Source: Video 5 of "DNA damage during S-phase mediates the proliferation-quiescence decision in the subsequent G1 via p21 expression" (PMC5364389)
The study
The authors film single human hTert-RPE1 cells (non-transformed) growing in culture, to follow the CDK inhibitor p21 through the cell cycle and ask how its level is controlled and how it relates to cell cycle progression.

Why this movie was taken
It belongs to the experiments testing ubiquitin ligases previously implicated in p21 degradation. Cells were treated with siRNA against Cdt2, part of the ligase CRL4-Cdt2; siRNA was given 6 or 24 h before imaging (which is not stated for this movie). Both markers are tagged at the endogenous genes. Red: mRuby-PCNA, nuclear, forming bright foci at sites of DNA replication in S-phase and more even in G1 and G2. Green: p21-GFP, nuclear, reporting p21 protein level. Red and green together look orange to yellow. Single panel, spinning disk confocal, 20x objective, one frame every 10 min; printed clock 0 to 22 h 30 min. No scale given. The authors follow the cell second from the top at the extreme right edge in the first frame, which they say starts in G1.

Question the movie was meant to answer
How do p21 level and replication foci behave over time in individual cells depleted of Cdt2?

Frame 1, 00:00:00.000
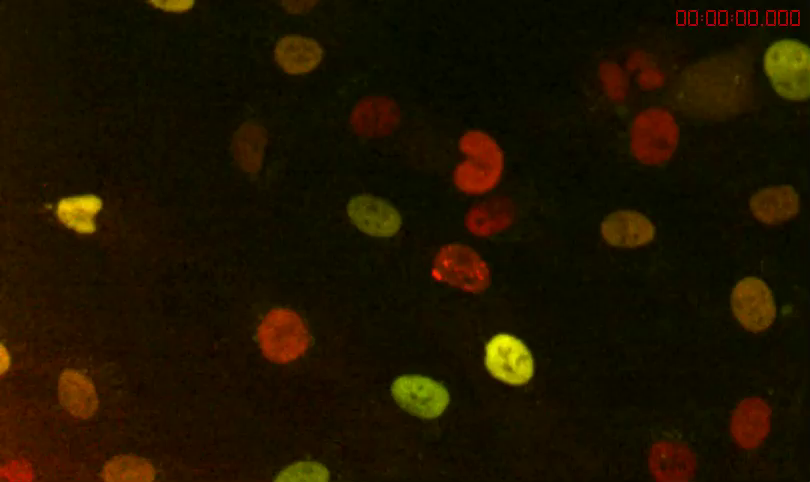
These RPE1 cells are cycling asynchronously, and each nucleus reports on two partners. PCNA is the sliding clamp that holds polymerases on DNA, so it gathers into foci where DNA replicates. p21 inhibits cyclin-CDK complexes and restrains S-phase entry. From other work, p21 binds DNA-loaded PCNA through its PIP box, and CRL4-Cdt2 recognises that complex and ubiquitinates p21, so replication itself triggers p21 destruction; SCF-Skp2 also contributes. Depleting Cdt2 tests whether p21 can still be cleared at S-phase onset and kept low through S. CRL4-Cdt2 also destroys Cdt1 and Set8, and losing Cdt2 causes re-replication (PMC8871960), so a p21 rise could also reflect damage and p53-driven synthesis.

The population is strongly heterogeneous now: some nuclei hold abundant p21, others almost only PCNA. The one clearly replicating cell, near the centre, has coarse PCNA foci, several at the nuclear edge, suggesting mid-to-late S, and little visible p21. So p21 can be low during replication here, although knockdown in this cell is unknown. The followed cell at the right edge has moderate p21 and even PCNA, consistent with its stated G1; even PCNA alone cannot separate G1 from G2. Near the top right, one cell has both markers spread through its whole body, so it is in mitosis and carries p21. A p21-poor pair of small lobed nuclei beside it is probably newborn.

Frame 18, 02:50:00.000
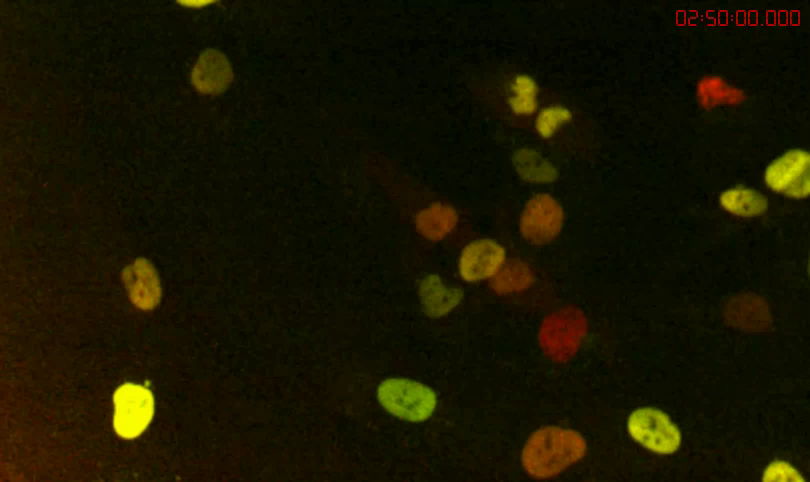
Cells leave G2, divide and build up p21, at least two of them carrying p21 through mitosis. The upper-right mitotic cell splits by 00:30 into daughters that keep p21. A second cell, seen near the top, gains p21 for two hours while its PCNA stays even, then disperses both markers by 02:10 and has two p21-positive, lobed daughters by 02:50. The kidney-shaped nucleus disperses PCNA by 01:50 with little p21 and separates by 02:20. A neighbour of the replicating cell divides by 01:00; the p21/PCNA ratio in its daughters rises from about 0.4 to 0.7 by 02:50. Because re-import would restore both markers, this gain suggests new synthesis or stabilisation; G2-derived p53 activity is one possible cause.

The cell with coarse PCNA foci has lost them by 00:30, so it has probably finished S phase. It then gains p21 slowly without dividing, which fits G2 recovery once replication-coupled destruction stops.

The followed cell loses about half its p21 and a third of its PCNA, but no replication foci appear, so S-phase clearance remains untested there.

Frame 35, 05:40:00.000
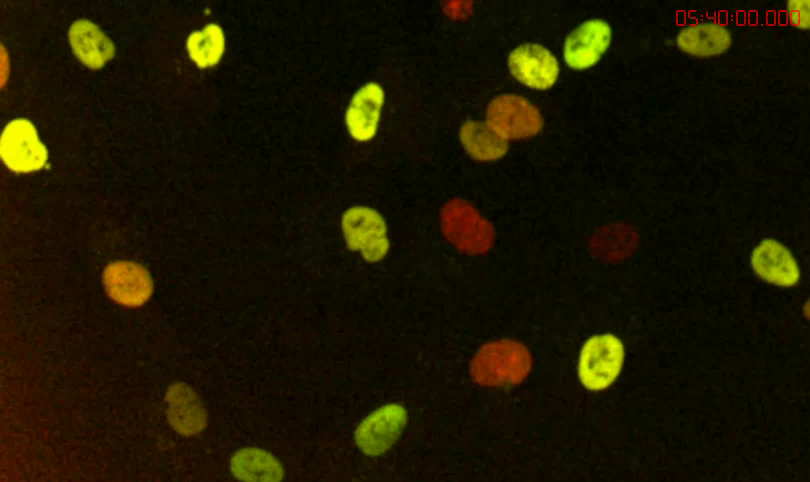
The followed cell appears to enter S phase. It loses nearly all p21 between 02:50 and 04:40 while PCNA is dim; then PCNA recovers and becomes mottled, with dark holes that are probably nucleoli, and p21 stays near zero to 05:40. That texture suggests early S, with replication sites too fine to resolve. p21 can thus be cleared at G1/S under Cdt2 siRNA, through SCF-Skp2 or incomplete knockdown.

Two replicating or possibly replicating cells instead gain p21. A cell migrating in from below has coarse PCNA foci and little p21 at 04:00-04:30; the foci thin out by 04:40, PCNA is nearly even by 05:10, and p21/PCNA more than doubles by 05:40. It may have finished S, or paused. The lower of two bright p21-poor nuclei rises from a ratio near 0.05 to 0.3 while keeping one small PCNA focus until about 05:10, and its nucleus has enlarged steadily, so p21 may be returning during S. Its central neighbour stays p21-poor.

A p21-rich cell breaks down its nuclear envelope by 04:20 and has two compact p21-rich daughters by 05:10. Its p21 did not block mitotic entry, and both daughters probably inherit it.

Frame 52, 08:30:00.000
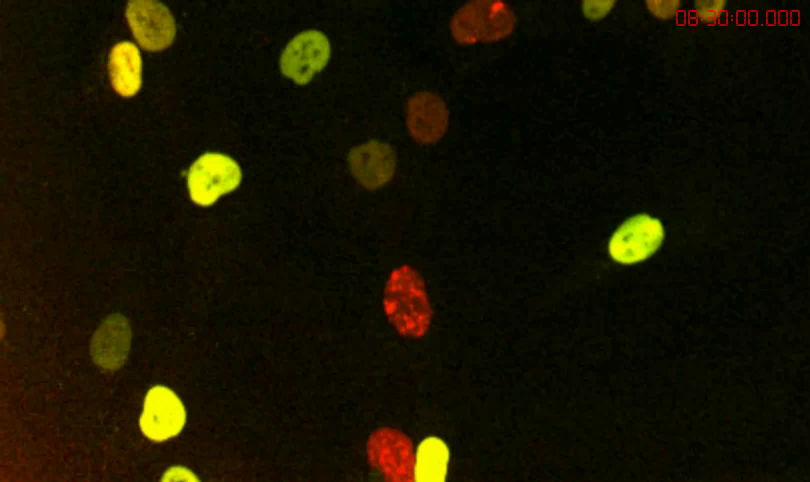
P21 falls again as replication foci return. The cell that had lost its foci and regained p21 by 05:40 shows bright PCNA foci again at 06:20-06:40, while its p21/PCNA ratio drops from about 0.5 to 0.33. It had therefore probably paused within S, although re-replication could also restore foci. The lower bright nucleus likewise falls from about 0.3 to 0.13 by 08:00 as coarse foci develop from 06:20. The central cell stays p21-poor throughout and builds foci from 06:00 into coarse clusters by 08:30, suggesting mid-to-late S. p21 turnover thus still follows visible replication, through residual Cdt2 or SCF-Skp2.

The followed cell does the reverse. Its p21 climbs from near zero to a ratio of 0.4 by 08:10, within about three hours of apparent S entry, while PCNA brightens and its mottling smooths. p21 re-accumulating during S is what impaired CRL4-Cdt2 activity would predict, though no coarse foci prove that replication continues.

A left-hand cell loses half its relative p21 by 07:00 and recovers by 08:30 without resolved foci. A cell at the left edge forms bright foci at 06:50-07:30 while keeping some p21.

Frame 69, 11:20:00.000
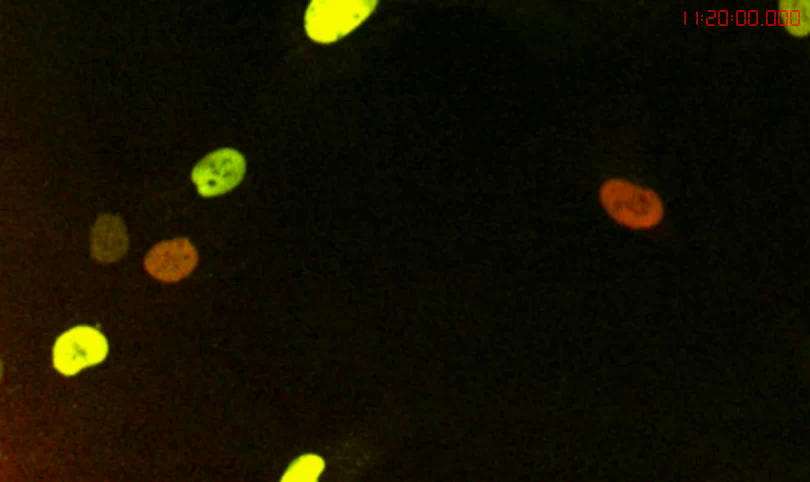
The central cell finishes replication and rebuilds p21. It has coarse PCNA foci until 09:00, loses them between 09:10 and 09:30 and then keeps nearly even PCNA. Its p21/PCNA ratio, about 0.15 while foci were present, rises gradually to about 0.33 by 11:20. This order, unloading first and p21 recovery second, again suggests that loaded PCNA drives turnover. Some clearance capacity therefore persists under Cdt2 siRNA, probably through residual Cdt2 or SCF-Skp2. Its lower neighbour leaves the field, so its exit is not followed.

The followed cell, migrating leftward beside a dim one, loses p21 a second time: its ratio falls from 0.4 at 08:10 to below 0.2 by 09:30-10:00, then passes 0.5 by 11:20. Its PCNA is mottled again as p21 falls and smooths as p21 returns, without coarse foci. Renewed replication with unresolved sites could explain this; pulsed p21 synthesis is the alternative. The dim neighbour's p21 hardly changes.

The brightest lobed nucleus keeps high p21, even PCNA and a tiny attached body, perhaps a bleb or micronucleus. Damage-induced p53 arrest is possible but untested. No mitosis is visible.

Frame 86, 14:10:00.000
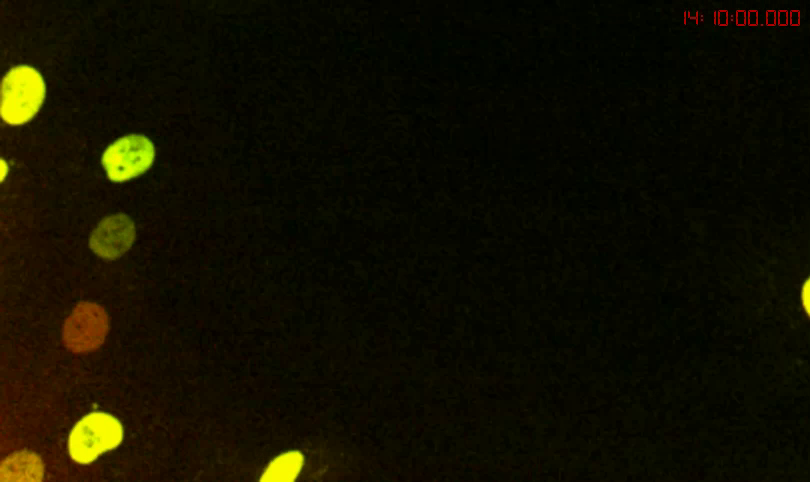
The followed cell's p21 falls and recovers a third time without visible replication foci. Its p21/PCNA ratio peaks near 0.57 at 11:40, drops to about 0.23 by 13:10 and regains 0.44 by 14:10, while PCNA stays even. The peaks at 08:10 and 11:40 and the lows near 09:50 and 13:15 are each about 3.5 h apart, so p21 is oscillating in this cell. Pulsed p53-driven synthesis of a short-lived protein would fit, as would intermittent turnover as replication resumes and pauses; neither is tested here. Focal drift is less likely because p21 falls relative to PCNA.

Its dim neighbour is a daughter of the kidney-shaped cell that divided at about 02:20. Twelve hours later it has shown no replication foci, its PCNA remains low and its p21 rises further relative to PCNA, which suggests prolonged G1 or withdrawal from the cycle. The former central S-phase cell keeps gaining p21 and migrates out upward undivided, so its G2 outcome is lost.

The p21-rich nuclei still form no foci. The small body beside the lobed nucleus persists as a separate spot, favouring a micronucleus. No mitosis is visible.

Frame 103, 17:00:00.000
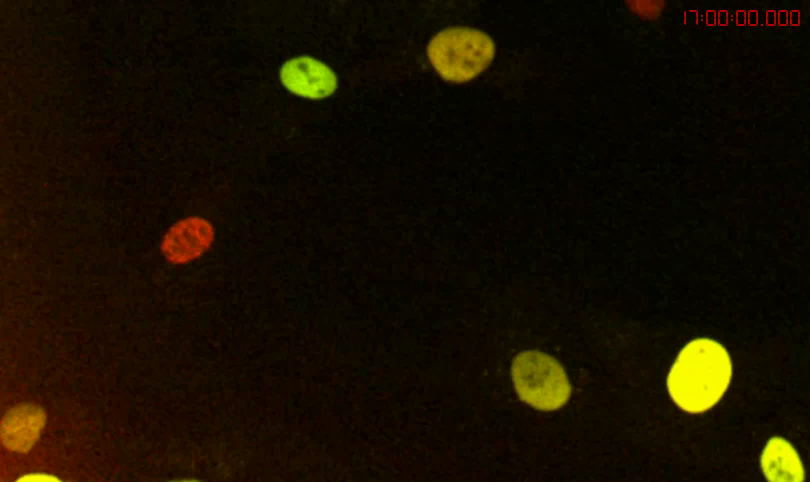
A cell that migrates in from above clears p21 as it appears to start replicating. Its p21/PCNA ratio falls from about 0.43 at 16:00 to 0.23 at 17:00 and is still dropping, while PCNA stays strong and becomes mottled, with dark holes that are probably nucleoli. The followed cell took on the same look when it first lost p21, so this suggests early S phase with fine, poorly resolved replication sites. Losing about half its p21 in an hour argues that turnover remains effective in this cell, through residual Cdt2 or SCF-Skp2, and shows the benefit: CDK2 is released as replication begins.

The followed cell, now at the left, instead regains p21 to a ratio near 0.75 by 15:40-16:40, above either earlier peak, with no clear foci. Each recovery reaches further than the last, as if synthesis increasingly outpaces turnover. Its dim neighbour leaves the field without having replicated visibly.

A newly arrived nucleus with high p21 and little PCNA suggests G1 or withdrawal from the cycle. The large, very bright nucleus at the right stays p21-rich without visible foci, possibly delayed in G2. No mitosis is visible.

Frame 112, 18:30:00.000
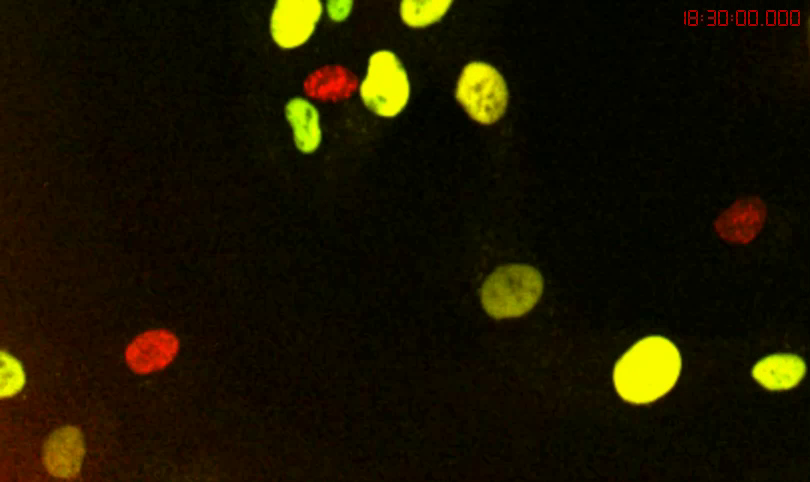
The cell that was clearing p21 at 17:00 now looks to be replicating: its PCNA gathers into brighter patches, several near the nuclear edge, from 17:20 to 18:10, while its p21/PCNA ratio drops to about 0.1. This strengthens my S-phase-entry reading; by 18:30 the patches weaken and p21 shows the first hint of a return.

Two more p21-poor cells migrate in from above. One develops strong, coarse PCNA foci by 18:00-18:30, suggesting mid-to-late S; the other has weaker, granular PCNA, probably also S phase. The first lies among p21-rich neighbours whose PCNA shows no foci, so p21 level follows each cell's own cycle state rather than its surroundings. Low p21 in S thus remains common under Cdt2 siRNA, again pointing to residual Cdt2 or SCF-Skp2.

The PCNA-rich upper cell gains p21 relative to PCNA steadily through the interval. Its nucleus is briefly squeezed around 18:00, which could concentrate both markers but not shift their ratio, so synthesis or stabilisation is likelier. The followed cell keeps its regained p21 with even PCNA. No mitosis is visible.

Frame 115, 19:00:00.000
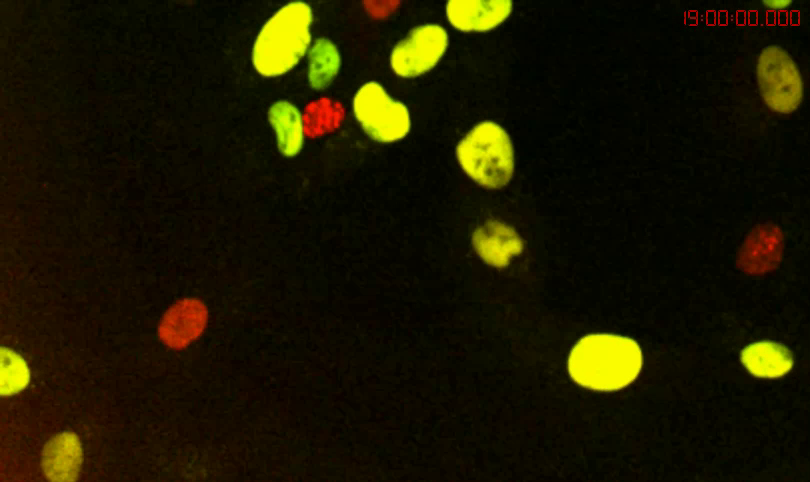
One cell may be preparing to divide while carrying p21. The central nucleus, with moderate p21 and even PCNA, keeps a smooth oval outline until 18:50, then by 19:00 is smaller, brighter and notched. Both markers remain nuclear, so the envelope is mostly intact; probably this is prophase, but squeezing by migration could also deform it.

Replication continues elsewhere without p21 build-up: the cell among p21-rich neighbours keeps coarse PCNA foci, and the dim right-hand nucleus gains distinct foci, confirming S phase.

The lower-left PCNA-rich cell, the one that cleared p21 before 17:40, instead smooths its PCNA and regains some p21, with the ratio doubling to about 0.2. Two hours is short for a full S phase, so p21 is probably re-accumulating before replication is complete, as it appeared to do in the followed cell; an S phase that began before the cell came into view is the alternative.

The followed cell starts its steepest rise so far, p21/PCNA climbing from about 0.7 to nearly 1.0 in 30 min, and the PCNA-rich upper cell keeps gaining p21 after its squeeze. Both changes shift the ratio, so they are accumulation rather than concentration.

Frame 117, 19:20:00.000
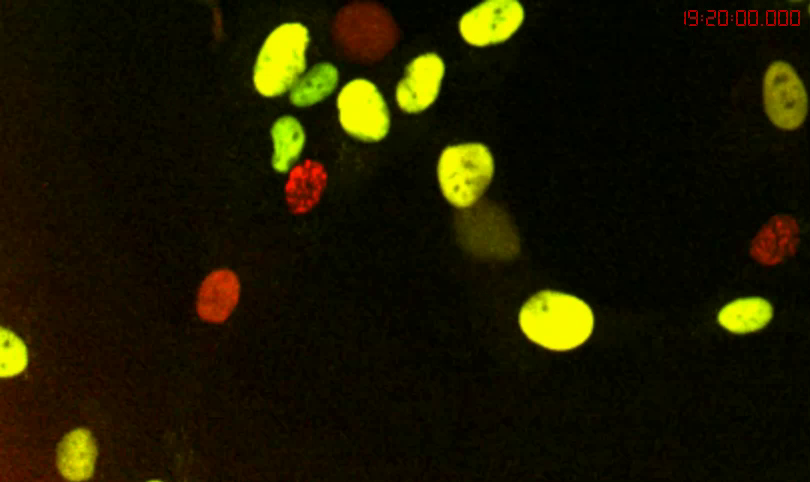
Two cells enter mitosis, one carrying p21 and one with almost none. The central cell's prophase is confirmed: by 19:10 both markers leave its notched nucleus and fill an elongated cell body, which is shorter and rounder by 19:20. CDK1-cyclin B probably drives this envelope breakdown and rounding, so the cell's moderate p21 did not prevent entry. Its dimming mainly reflects dilution into the cytoplasm, not necessarily p21 destruction.

A p21-poor cell that has just entered at the upper edge likewise releases PCNA by 19:10 and is round by 19:20. Its earlier history was out of view, so it was probably in late G2. Cells can therefore reach mitosis with very different p21 levels, a difference their daughters may inherit.

Replication continues in the other two p21-poor cells: one keeps coarse PCNA foci, while the right-hand nucleus, which earlier looked only granular, shifts from dots to larger patches, suggesting later S phase, though focus may contribute. The followed cell does not divide but keeps accumulating p21, which now slightly exceeds PCNA in signal.

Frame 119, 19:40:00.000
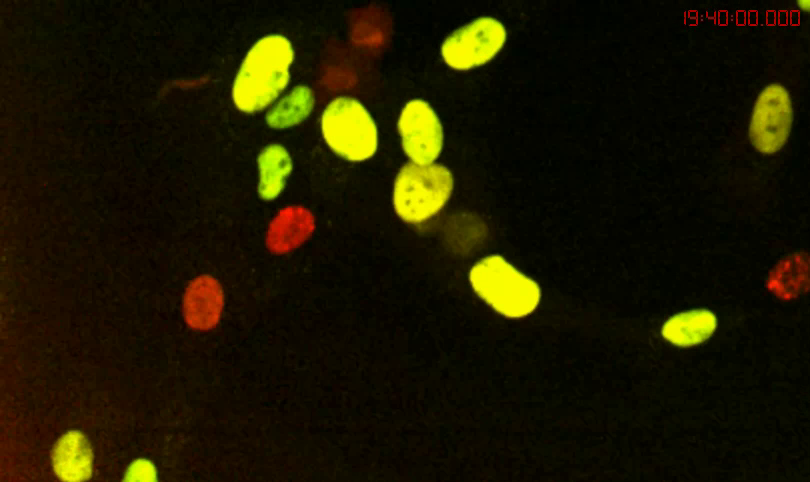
Both mitotic cells now split in two, within about 20 min of releasing PCNA, so neither p21 level causes an obvious mitotic delay. The p21-poor cell at the upper edge is two separate bodies by 19:30. By 19:40 each has a small PCNA-rich core inside a weaker haze, as expected when nuclear envelopes re-form and import resumes. These daughters carry at most a trace of p21, so any early-G1 rise must come mainly from new synthesis or stabilisation rather than inheritance.

The p21-carrying cell also becomes two dim bodies by 19:30, one partly hidden by a neighbouring nucleus. Both markers remain diffuse, so its nuclei have not clearly refilled; p21 is probably shared between the daughters.

The replicating cell beside the p21-rich group loses much of its coarse PCNA pattern between 19:30 and 19:40, probably approaching the end of S phase, although focus could contribute. Its p21 has not returned. The right-hand nucleus keeps distinct foci and little p21, so it is still replicating.

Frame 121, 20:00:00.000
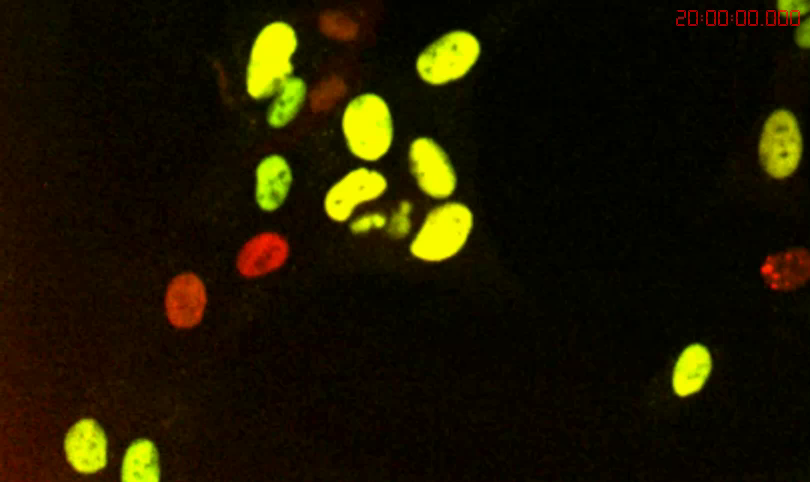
The p21-carrying cell leaves mitosis and rebuilds two nuclei that both inherit p21. Its haze clears by 19:50 as p21 and PCNA collect in two small, lobed bodies, which brighten by 20:00. Return of both markers together points to envelope re-formation and import, so new p21 synthesis is not needed. The lobes may smooth out as the nuclei expand, though chromosome missegregation remains possible. Neighbouring nuclei curve around the daughters, probably deformed by crowding as the new cells respread.

The p21-poor pair also completes re-import: cytoplasmic PCNA fades and the nuclei sharpen. They pick up a faint p21 signal, the p21/PCNA ratio rising from about 0.24 to 0.36 in 20 min, which suggests some early-G1 synthesis or stabilisation unless p21 is simply imported faster. Sister pairs thus begin G1 with different p21 levels, largely set by their mothers.

The replicating cell beside the p21-rich group now has nearly even PCNA, supporting S-phase exit, but p21 has not recovered, so recovery lags clamp unloading. The right-hand nucleus keeps fewer, larger foci clustered toward one edge, suggesting late S phase.

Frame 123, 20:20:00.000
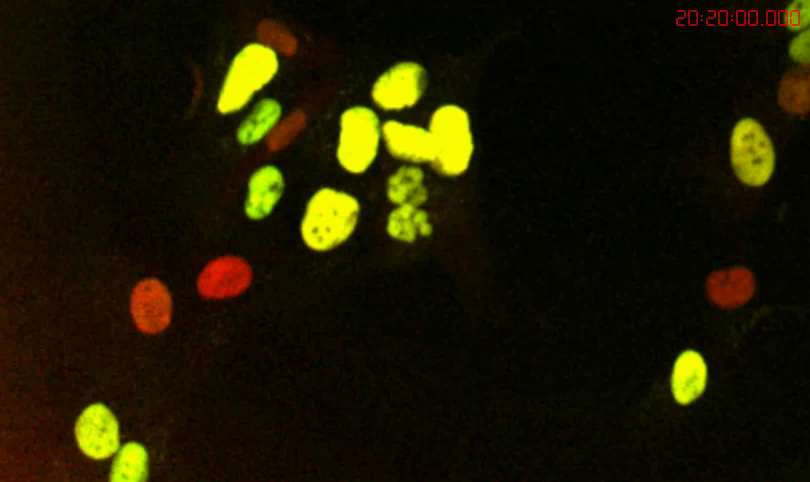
The right-hand cell is finishing S phase: its PCNA clusters shrink to a few weak foci by 20:10 and are essentially gone by 20:20, as expected when the last replication sites complete and clamps are unloaded. Focus could hide small remnants. Its p21 is still barely visible, as in the replicating cell beside the p21-rich group, whose PCNA has stayed nearly even since 20:00. In both, the lag fits p21 having to be rebuilt by synthesis after turnover slows. The lower-left PCNA-rich cell, in contrast, keeps regaining p21.

The p21-carrying daughters keep expanding their nuclei, probably through import and chromatin decondensation. One becomes rounder, while its sister still has separate-looking lobes, so incomplete nuclear fusion or missegregation remains possible. Both keep p21 and PCNA, without a clear shift in their ratio. The curved neighbouring nucleus rounds up as the daughters move away, supporting reversible deformation by crowding.

The p21-poor sisters elongate and separate further, keeping their faint p21 without a further rise.

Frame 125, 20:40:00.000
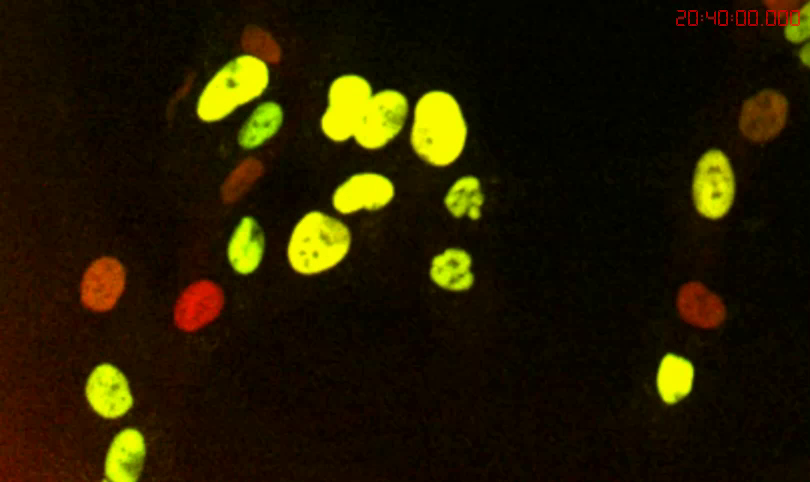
The p21-carrying sisters move apart and settle into early G1. Their nuclei lie side by side at 20:30 and are well separated by 20:40, so these are two independent cells. Both keep p21 slightly ahead of PCNA, more than their mother had, which could mark new accumulation on top of the inherited pool. Their outlines stay lobed, and one keeps small attached lobules about 40 min after its nucleus re-formed, so my view that the other had rounded was premature.

The p21-poor sisters also migrate further apart, each with a faint, steady p21 signal. The two cells that recently lost their replication foci keep even PCNA and little p21, supporting S-phase exit with slow p21 recovery. The lower-left PCNA-rich cell recovers faster, its p21/PCNA ratio now above 0.35. The followed cell levels off p21-rich, with roughly seven times its starting p21 and even PCNA, still undivided; this fits a G2 delay.

The p21-rich neighbours rearrange, and the nucleus squeezed between them regains a bean shape, again showing elastic deformation. The small p21-rich nucleus at lower right turns angular and more uniform; prophase is possible, but compression or signal saturation could explain this.

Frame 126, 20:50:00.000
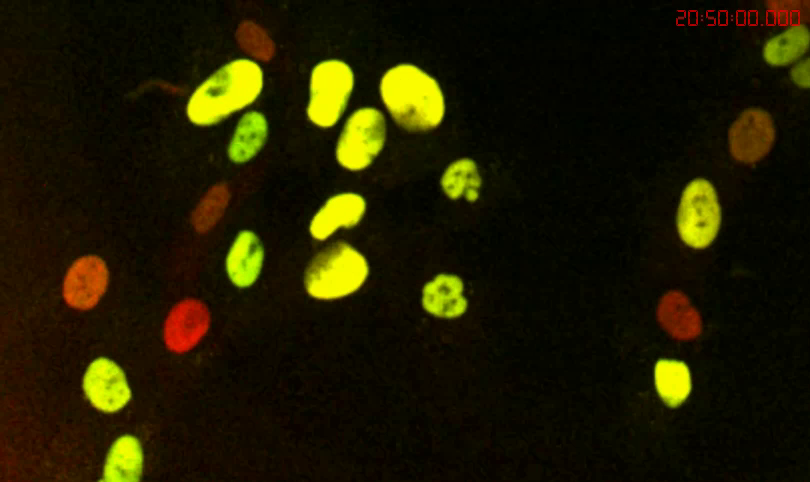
The p21-rich cells are rearranging rather than changing cell-cycle state. Two nuclei that were pressed together at 20:40 separate into one waisted and one oval nucleus, showing that they belong to distinct bodies and that crowding had shaped their outlines. The large nucleus below turns a dim side toward its bean-shaped neighbour. Both markers dim together there, which fits a nucleus tilting partly out of the focal plane as cells crawl over or past one another, not local p21 loss. None forms resolved PCNA foci, although near-saturated signal could hide them.

The p21-carrying sisters move further apart and keep their p21 and lobed outlines, so about 50 min after re-forming their nuclei remain irregular. The angular p21-rich nucleus at lower right still retains both markers without rounding or release, so prophase gains no support.

The two cells that recently lost replication foci keep even PCNA and little p21, extending the recovery lag, whereas the lower-left PCNA-rich cell goes on regaining p21. The p21-poor sisters keep a faint p21 signal that is not rising clearly.

